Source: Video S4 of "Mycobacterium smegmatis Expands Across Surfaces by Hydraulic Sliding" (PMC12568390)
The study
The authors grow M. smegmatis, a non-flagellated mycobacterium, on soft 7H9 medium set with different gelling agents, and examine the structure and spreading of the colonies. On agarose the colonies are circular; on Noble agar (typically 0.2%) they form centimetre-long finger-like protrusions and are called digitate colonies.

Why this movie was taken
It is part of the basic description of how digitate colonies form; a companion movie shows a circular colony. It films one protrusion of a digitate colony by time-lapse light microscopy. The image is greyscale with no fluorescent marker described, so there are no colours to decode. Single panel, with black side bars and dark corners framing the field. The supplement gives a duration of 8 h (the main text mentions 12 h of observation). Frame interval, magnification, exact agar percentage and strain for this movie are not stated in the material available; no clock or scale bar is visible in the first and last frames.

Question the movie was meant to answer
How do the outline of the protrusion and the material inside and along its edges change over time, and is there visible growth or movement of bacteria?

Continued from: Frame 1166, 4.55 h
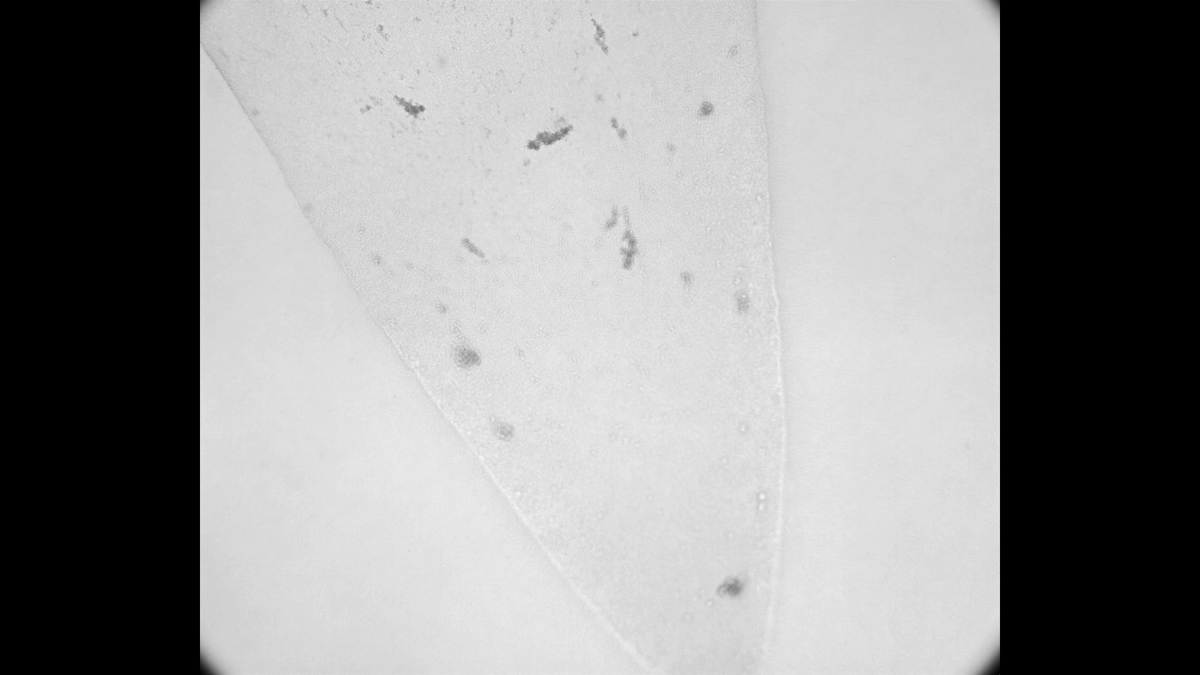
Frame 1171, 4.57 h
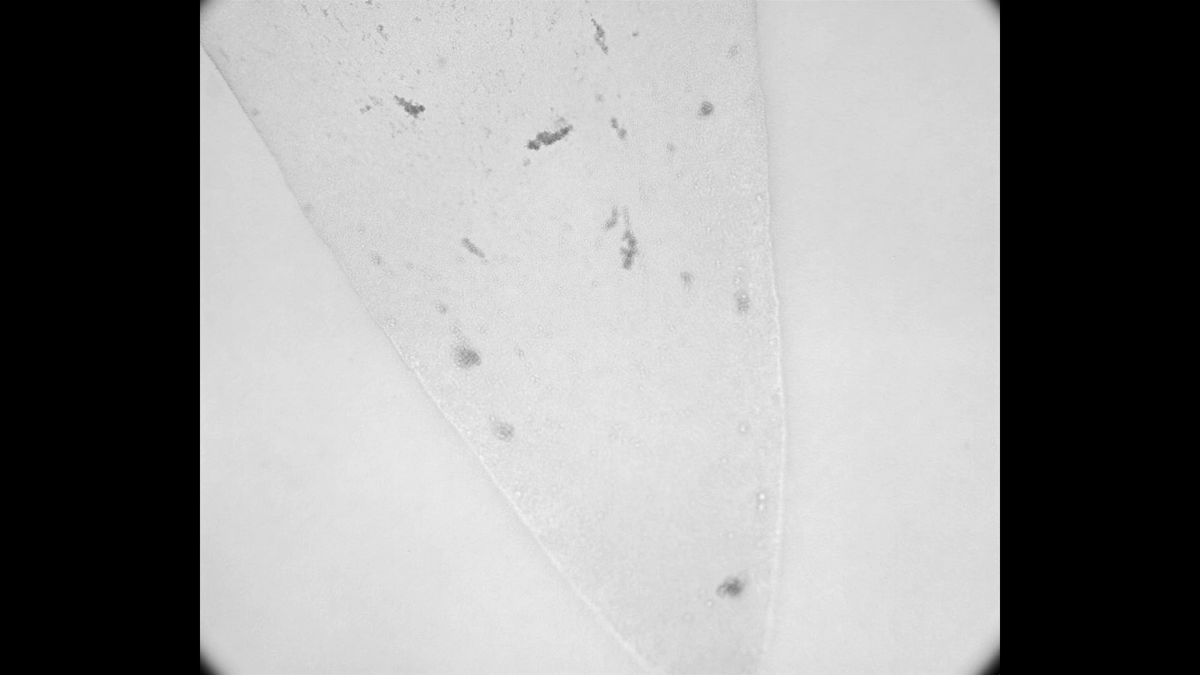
The finger shows no change over this interval, but that says nothing about the cells, because the recording repeats the same image through most of it. Core clumps, clumps captured along both flanks and the rim therefore hold identical positions and shapes. In the step just before, the core clumps slid forward by a small but resolvable amount while the captured clumps barely moved, so the core's motion is not too slow to register in about a minute. The stillness should not be read as the stream stopping, nor as evidence that cells make no slip or surge.

Division would enlarge the population by well under 1% in this time at a three-hour doubling, so growth would not show in any case. The interval cannot help separate growth pressure from fluid flow.

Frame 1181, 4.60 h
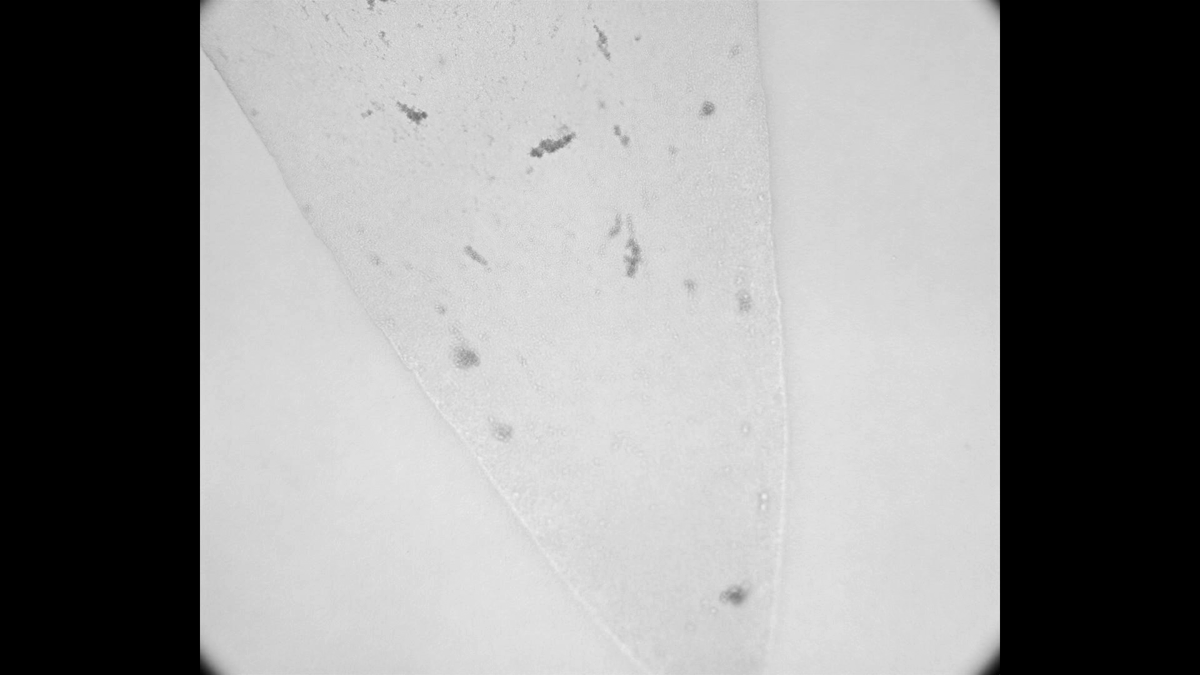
The core is still sliding toward the tip between nearly stalled sidewalls, and about two minutes is enough to show it. The darkest clump, the two long clumps behind it and a small clump just inside the steep flank advance by nearly the same amount, keeping their shapes and spacing. The captured clumps on both flanks barely advance, and those by the steep flank edge slightly outward with the rim. This contrast rules out stage drift.

Toward the steep flank, nearly all the speed is lost between that small clump and its captured neighbour. Farther back, a speck between core and flank moves at under half the core's pace, supporting the earlier finding that the shear zone is broader there. Cells probably slip past one another in this zone while adhesion or gel drag holds the margin.

Nearly uniform axial motion again points to supply from upstream, but growth pressure and fluid flow remain unresolved.

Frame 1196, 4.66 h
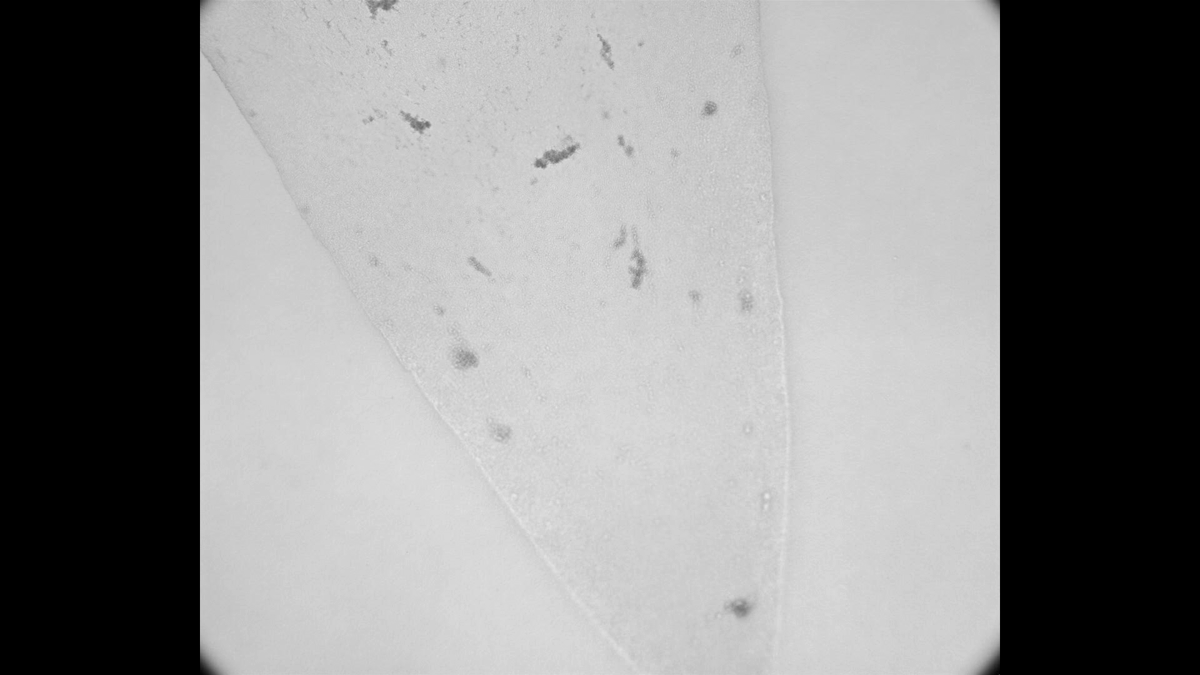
The core keeps sliding toward the tip at a fairly steady pace, and its boundary with the stalled cells on the longer flank is now sharply placed too. A faint speck just inside the two captured clumps there advances as far as the long clumps upstream, while the captured clumps only edge outward. Most of the speed is therefore lost within about a seventh of the local width, much as on the steep flank near the front. Farther back by the steep flank, a speck still moves at about a third of the core's pace, so shear stays broader there.

The longer rim shifts outward more near the front than farther back, so the youngest sidewall is probably still widening before adhesion or gel drag holds it. Division, sideways flow or both could supply those cells.

Clumps keep their shapes, and more of a large clump enters from upstream, confirming continued supply without separating growth pressure from fluid flow.

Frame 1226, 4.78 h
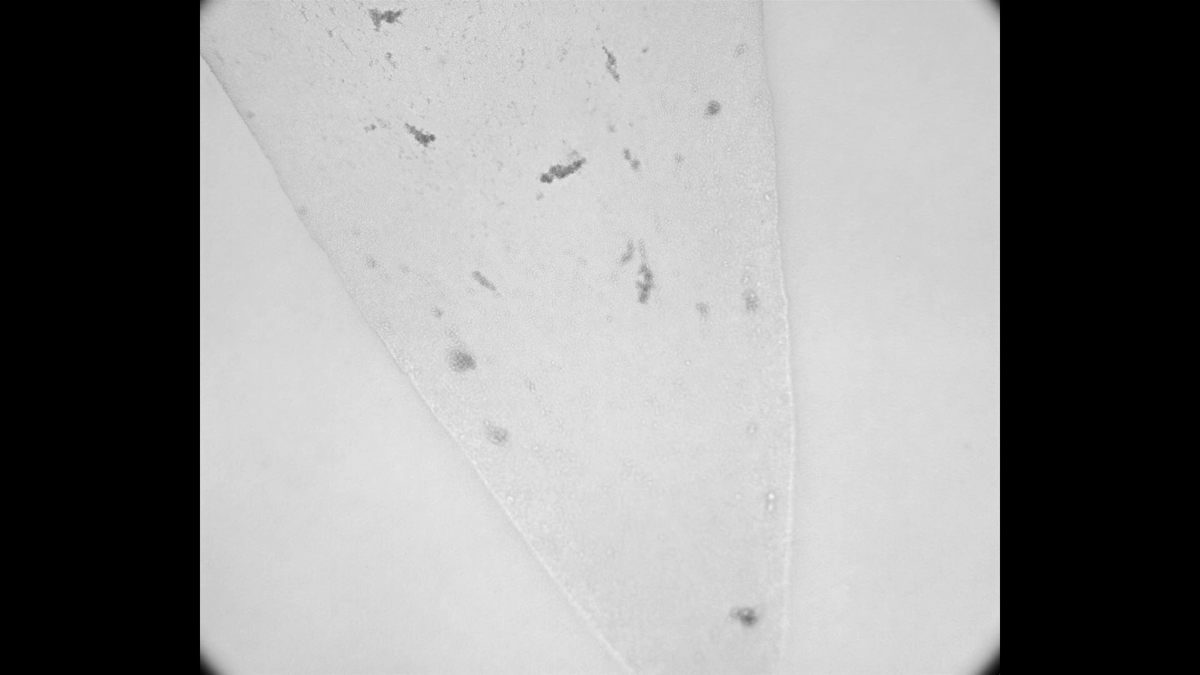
The core keeps sliding at a steady pace, but its leading dark clump, now close to the steep flank, is probably entering the shear zone. It covers only about 70% of the distance travelled by the two long clumps behind it, so the nearly rigid core of my earlier notes no longer reaches that far forward. The small clump just inside the steep flank still nearly keeps pace, while its captured pale-centred neighbour moves only outward. Capture therefore seems to depend on distance from the local rim, and the rim converges on the axis toward the tip.

Cells between the long clumps and the lagging clump are shortened along the axis by roughly 1%, and the finger widens by a few percent toward the front but less far back. Material arriving faster than it is carried away probably pushes the sides out there. Division could supply part of this, since a three-hour doubling would add about 3%. Growth pressure and fluid flow still both fit.

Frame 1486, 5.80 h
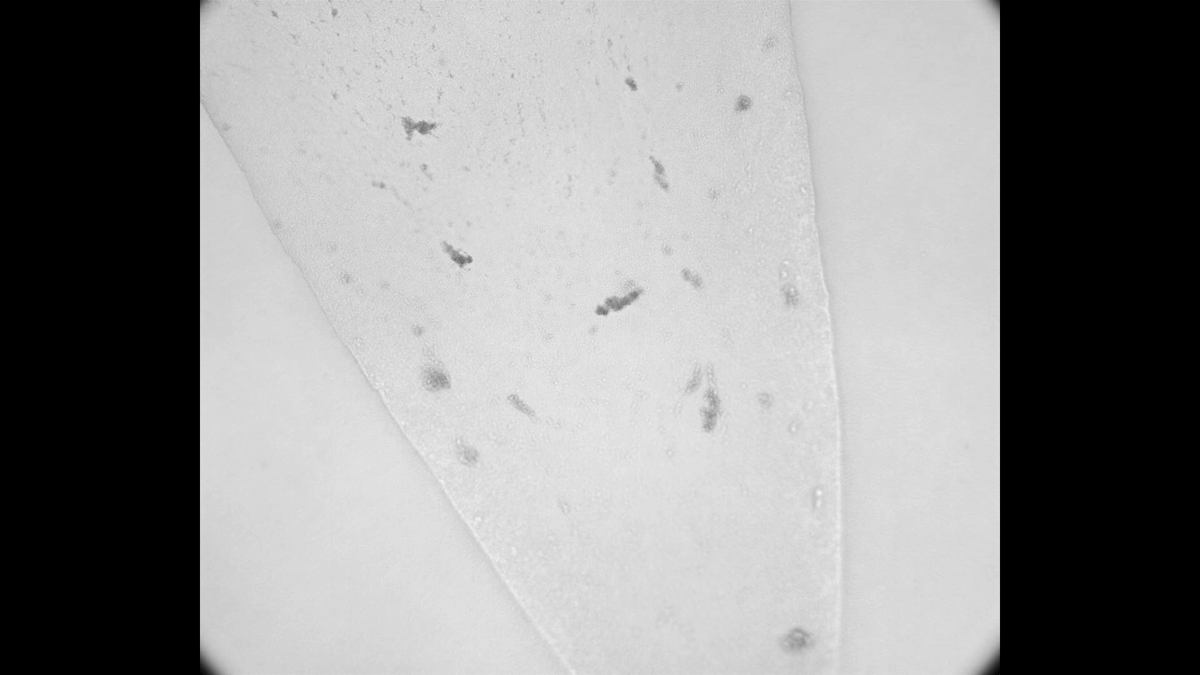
The finger keeps sliding forward along its core while its sides capture cells, and the capture of the darkest clump, suspected in my last note, is now visible. Its forward motion fades to almost nothing by about 5.4 h, and afterwards it drifts outward with the steep flank. The small clump just inside that flank also loses pace late in the hour, so the stalled margin is probably thickening inward.

The core advances fairly steadily, but calling it nearly rigid now needs correcting: most clumps farther forward outrun those upstream, stretching the core by about 6% on average along the axis and about 10% across it. Together this is roughly two-thirds of the 27% areal gain expected from a three-hour doubling, so local division could explain much of the stretching, though flow could also produce it. Clumps captured along each flank, by contrast, mostly keep their mutual spacing to within 2%, so the margins move outward as nearly rigid walls and show little growth within the plane.

The rearmost clumps still move forward, so supply from upstream continues. Width rises by over 40% toward the front but under 20% midway, probably because arriving cells turn sideways there. Growth pressure and fluid flow remain unresolved.

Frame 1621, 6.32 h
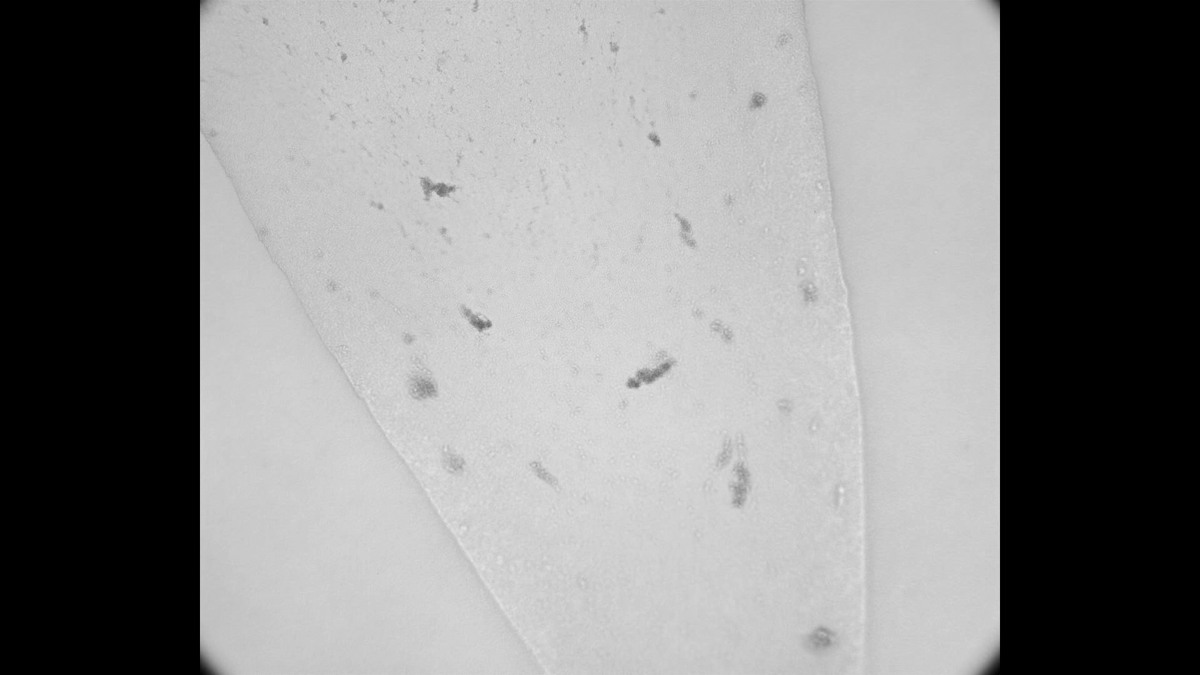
The core keeps sliding forward at a steady pace, but its lane toward the steep flank is narrowing as the stalled margin thickens inward. The small clump just inside that flank, already slowing in my last note, now makes under a tenth of the core's advance and mostly drifts outward. The next pale clump inward falls from about three-quarters to two-thirds of the pace of the long clump beside it, so it is probably the next to be captured. On the longer flank, a speck farther back moves at about a third of core speed, while its captured neighbours mainly drift outward.

Within the core, axial spacing grows by about 2–7% and sideways spacing by about 3–7%, approaching the 13% areal gain of a three-hour doubling. Division could therefore supply much of this stretching. Width grows faster near the front (about 15%) than midway (about 7%), so arriving cells probably still turn sideways there. New specks keep entering from the colony, which again leaves growth pressure and fluid flow unresolved.

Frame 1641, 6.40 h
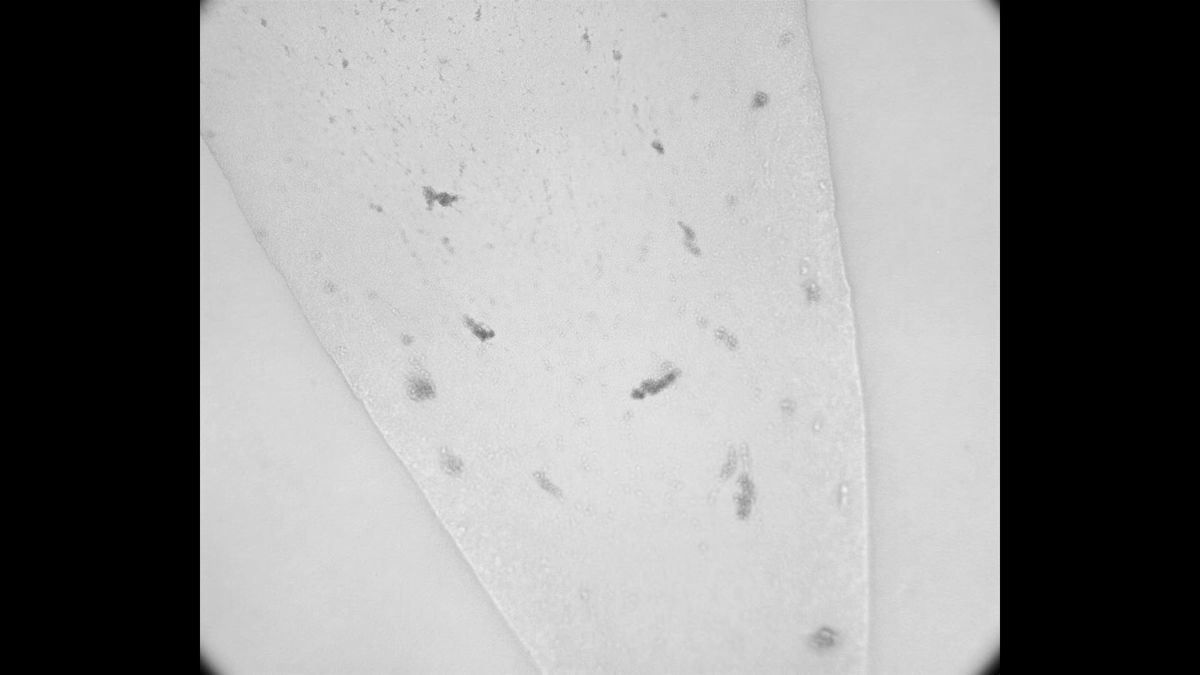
The core keeps sliding toward the tip without an obvious surge or stall, and capture along the steep flank has gone one step further. The small clump just inside that flank, which still crept forward in my last note, now shows no resolvable advance and only drifts outward with the rim. The pale clump next inward still moves at about two-thirds of the pace of the long clump beside it, so it remains in the shear zone and has not been captured. On the longer flank, a speck farther back again makes about a third of core speed, while the two captured clumps edge outward.

Core clumps nearer the tip slightly outpace those upstream, stretching the sheet by roughly 1–2% along the axis. Division at a three-hour doubling would add about 2% in area, so it could supply much of this, but the difference is close to measurement error. Clumps keep their shapes, which still favours passive, cohesive transport, with growth pressure and fluid flow unresolved.

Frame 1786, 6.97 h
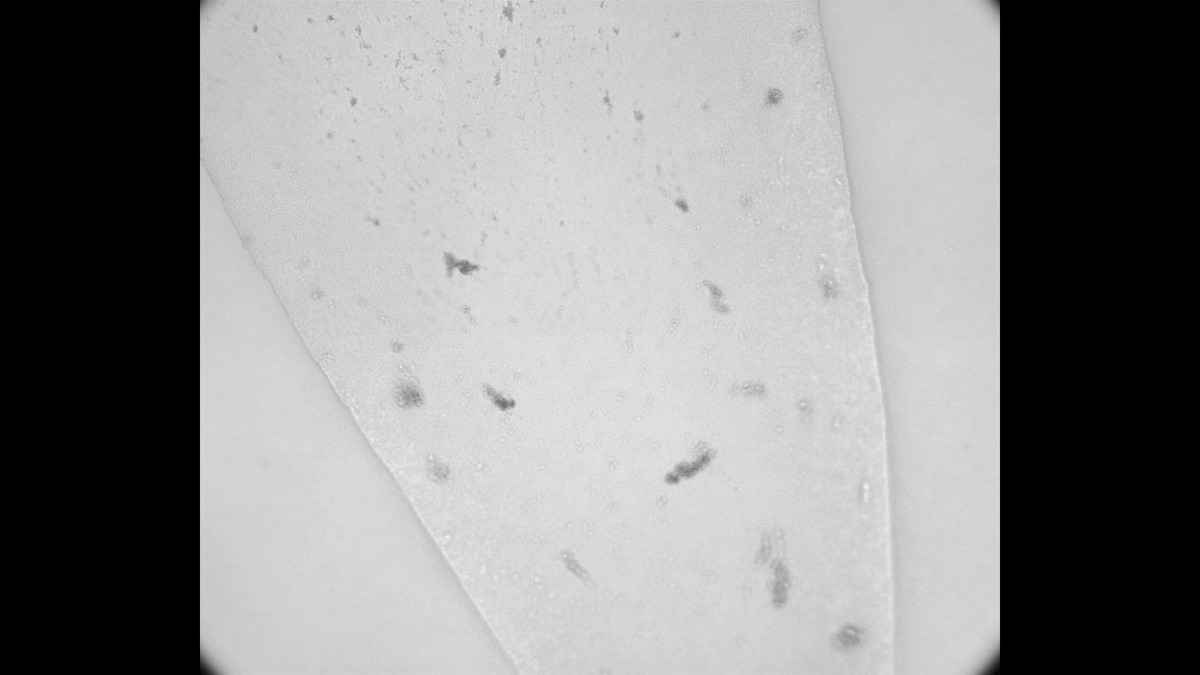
The core keeps sliding toward the tip, quickening by nearly half mid-interval and easing again by the end, while shear between it and the steep flank turns a clump of cells. The pale clump I thought would be captured next still moves at about 60–65% of the long dark clump's pace without clearly stalling. It rotates from oblique to nearly crosswise, its inner end swinging forward, as expected when cells on the core side move faster. The clump just outside it only drifts outward, so the margin still holds. This turning looks passive, imposed by neighbouring cells.

Toward the longer flank, captured clumps move mostly outward. Core clumps mostly separate, by about 1–10% along the axis and 1–4% across it. Division, adding about 14% area at a three-hour doubling, could supply much of this. Width grows by roughly 13% near the front and 6% midway, so sideways turning probably continues. More specks arrive from the colony, confirming supply without separating growth pressure from fluid flow.

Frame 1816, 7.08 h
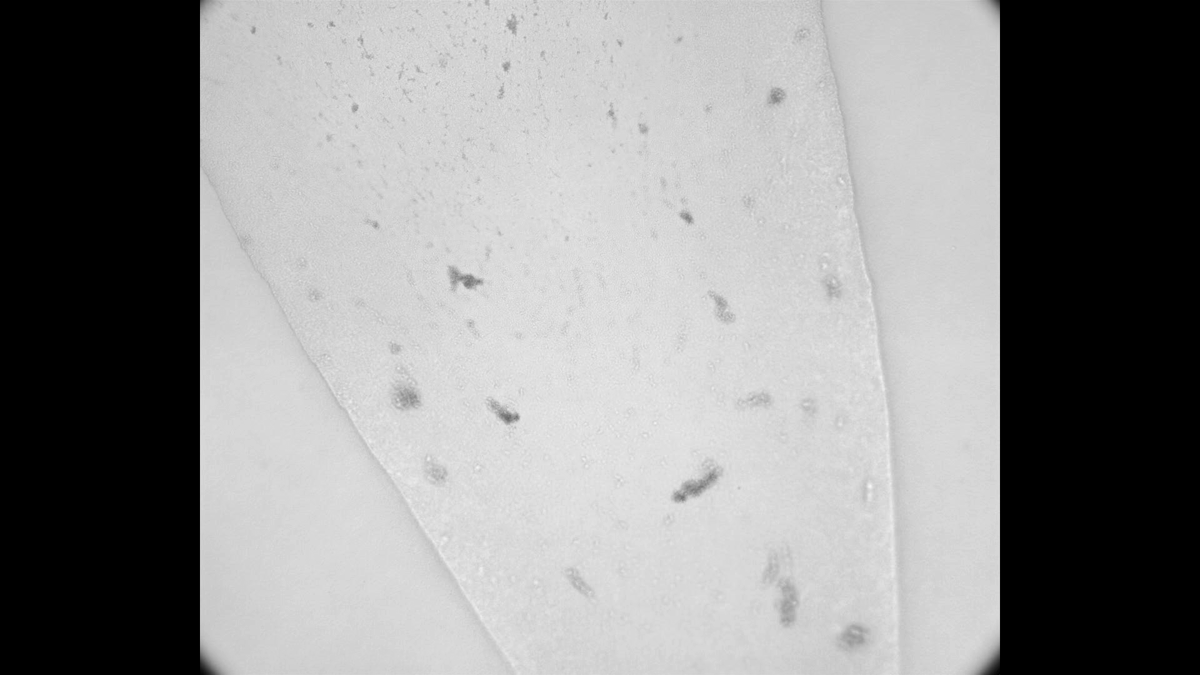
The finger's stalled margin along the steep flank is thicker where it is older, so the earlier idea that capture depends on distance from the rim needs adding to: position behind the front matters too. At broadly similar distances from that rim, a speck far back makes only about a fifth of the local core's advance, the pale clump midway makes about 60% of the long dark clump's, and a paired clump near the front fully keeps up with it. Cells probably keep joining the margin from inside as it ages, through adhesion or gel drag.

The pale clump tilts slightly past crosswise, its inner end still leading, as passive turning by shear would produce.

Core clumps nearer the tip move about a third faster than those upstream, stretching the core axially by roughly 2%, and the finger widens near the front by a similar amount. Division would add about 2.5% area at a three-hour doubling, so it could supply much of this. Material still arrives from upstream without a clear surge, leaving growth pressure and fluid flow unresolved.

